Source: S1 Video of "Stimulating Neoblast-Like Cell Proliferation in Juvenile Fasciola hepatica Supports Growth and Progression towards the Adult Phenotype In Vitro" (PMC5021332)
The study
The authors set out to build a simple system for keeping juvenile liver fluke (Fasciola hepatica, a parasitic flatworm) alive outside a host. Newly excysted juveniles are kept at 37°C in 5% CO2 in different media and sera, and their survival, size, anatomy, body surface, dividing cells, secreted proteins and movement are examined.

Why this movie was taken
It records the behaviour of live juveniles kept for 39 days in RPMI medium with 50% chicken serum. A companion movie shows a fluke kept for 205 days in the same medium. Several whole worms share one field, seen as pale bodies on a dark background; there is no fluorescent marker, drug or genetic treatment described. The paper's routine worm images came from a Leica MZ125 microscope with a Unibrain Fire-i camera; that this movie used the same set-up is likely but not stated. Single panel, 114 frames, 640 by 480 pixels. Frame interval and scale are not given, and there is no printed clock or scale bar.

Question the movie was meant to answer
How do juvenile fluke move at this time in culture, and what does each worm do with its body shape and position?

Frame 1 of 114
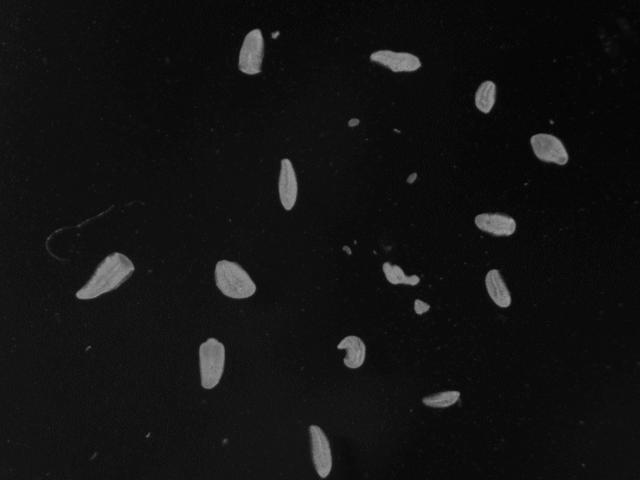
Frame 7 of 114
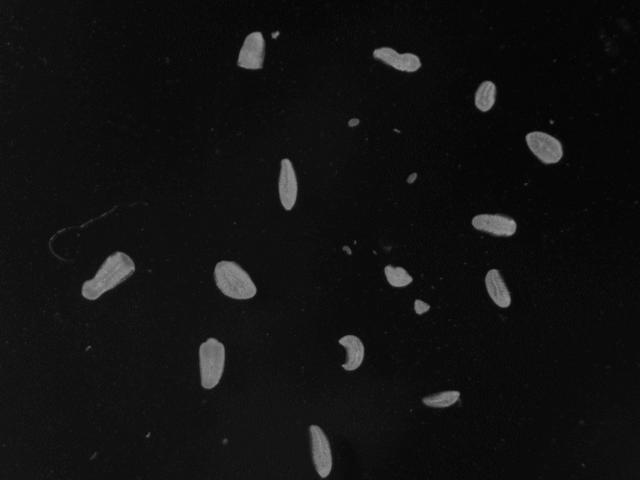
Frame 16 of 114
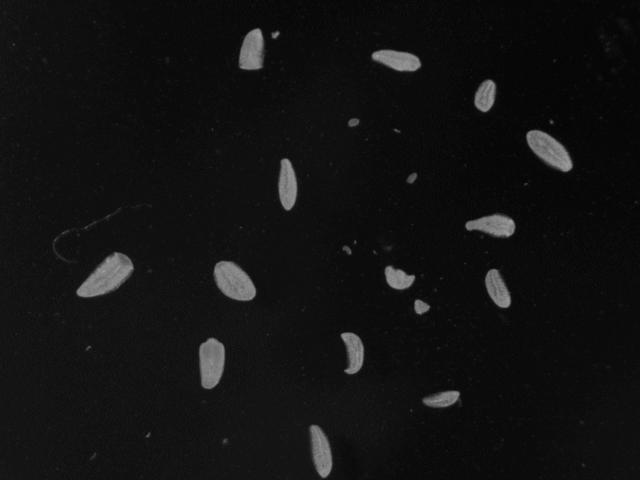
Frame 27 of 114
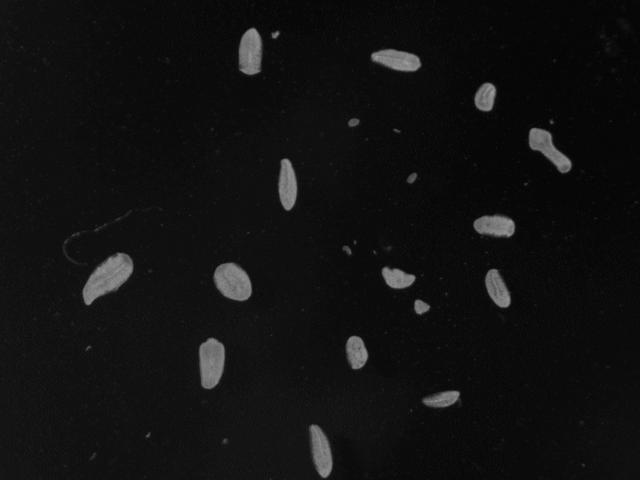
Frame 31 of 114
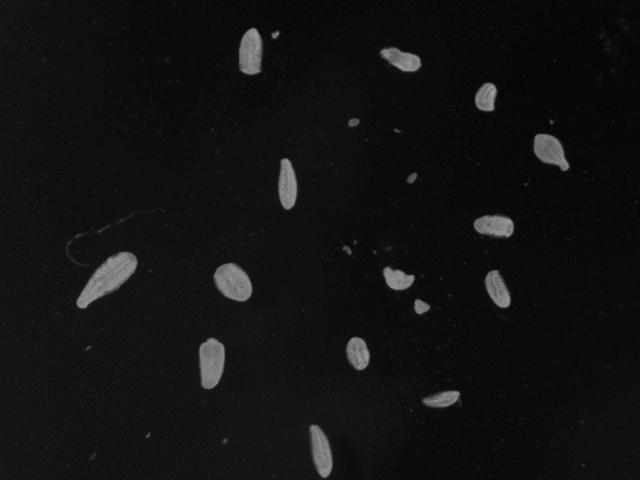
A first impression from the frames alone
Travelling squeezes keep one polarity within each worm, in four worms rather than three. Seen: the outer oval narrows one half and its bulb swallows that half toward the same end at 23-33 and 88-97. At frame 1 it already has a pinched tip at that end, gone by frame 4, which looks like the close of an earlier run. The arrowhead worm (58-72, 88-97) and thread-bearing worm (37-48, then again to 114) each repeat their own direction. The upper slender worm narrows the same half and refills it at 7-13, 30-35 and 91-99, so it appears to be a fourth case. Established: front-to-rear circular waves are described in juvenile liver fluke (cited in the notes). Inference: a fixed pacemaker region or polarised nerve-cord drive sets the direction, and this could mark the front of an unlabelled worm. In the upper worm the end that regrows is also the swallowed end, so 'probing end = front' may not hold for every worm.

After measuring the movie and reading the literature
Squeeze waves run one way in each fluke
In three of fourteen young liver flukes tracked in this film, strong squeezes moved along the body in one direction only, probably from head to tail, which earlier work already calls normal movement.

What could not be tested comes first. The suckers of these juveniles are near the limit of what the film resolves, so head and tail are inferred, and nothing here tests a pacemaker or nerve-cord cause. The claim of four equal worms also did not hold.

Young liver flukes kept for 39 days lie almost in place and squeeze themselves. A waist forms, moves along the body, and the swollen part behind it takes up the narrowed part. Of 14 bodies tracked, three do this strongly: the outer oval, the thread-bearing worm and the arrowhead worm. In plain width profiles, 9 of 10 waists in these worms move one way within their worm, one does not move measurably, and none reverses. A time-shuffled control gives p 0.002-0.004 for each. The crops agree. An earlier normalised count of 13 of 13 split single cycles into pieces. A measure in fixed image coordinates gave mixed signs, because retracting ends look like narrowing.

The upper worm has one clear run, at frames 91-98, which is shallow and shows only after normalising; one other run barely drifts and the third does not travel.

The companion movie helps with orientation. Its 205-day fluke has a ring-shaped ventral sucker at the front and paired midline lines running to the rear. The thread worm has the same layout, so its waves run head to tail. The oval and upper worm match less firmly, and the arrowhead is judged mainly by its probing tip. On this reading the end that is swallowed is the tail, and the upper worm's left end, which shortens and regrows, is probably its tail too. It is not good evidence against 'probing end = front'.

The 205-day fluke shows no travelling waist, in line with the source paper, which says probing is replaced by adult-like movement. None of the source figures opened plots movement.

The direction is already in print. PMC4730779 defines normal juvenile motility as waves of circular muscle contraction travelling from anterior to posterior. The finding is real in three worms, and known.

What is left is a small hint. Three of six hind squeezes follow a fore squeeze, and three start near mid-body without one; two of five fore squeezes fade out. Fore and hind body may be coupled only sometimes, but three worms in one short film cannot settle that.

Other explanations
1. One-way by chance (<3%): for it, few independent cycles (oval 2, thread worm about 3, arrowhead 3); against it, 0 reversals in 10 raw waists and shuffled p of 0.002-0.004.
2. Imaging artefact, drift or repeated frames (<2%): debris stays fixed beside the oval, no duplicate frames, worms are out of step.
3. Direction set by which end is stuck or anchored rather than by anatomy (about 10% as a contributor, not excluded): the thread worm touches a strand and worms barely travel; against it, worms facing different ways follow the same inferred polarity.
4. Profile artefact from bending or rolling (about 5% for the three strong worms; more for the upper worm, whose profile is unreliable once it curls after frame 100).
5. One fixed pacemaker region: untested. 3 of 6 hind squeezes start near mid-body with no fore squeeze just before, which argues against one fixed start point.

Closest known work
PMC4730779 (opened) is nearest: juvenile F. hepatica, full normal motility defined as circular contraction waves travelling from anterior to posterior, counted by eye in 30 s videos. Same species, stage, wave type and direction. Differs: culture serum and age, no wave-by-wave tracing. Left as new here: only the traced positions, and the weak hint that fore and hind squeezes can occur separately.
PMC5021332 (opened, source): names probing, no direction found.
PMC13722327 (opened by word search): juvenile motility assay, no passage on wave direction found.
PMC6691982, PMC7284125: search entries only, neural control of fluke movement.

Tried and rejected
Four equal worms: rejected, three strong plus one shallow run. 13 of 13 as the headline count: replaced by 9 of 10 after the raw-width check. Dark end patch alone as a tail mark: rejected, the 205-day fluke has a dark front too. Lab-axis deficit centroid: gave mixed signs. Reverse waves: none in the three strong worms; the upper worm's opposite drift at 103-108 is in a curled pose and has no trend in raw widths. Travelling waist at 205 days: none. Real speeds: no clock or scale.

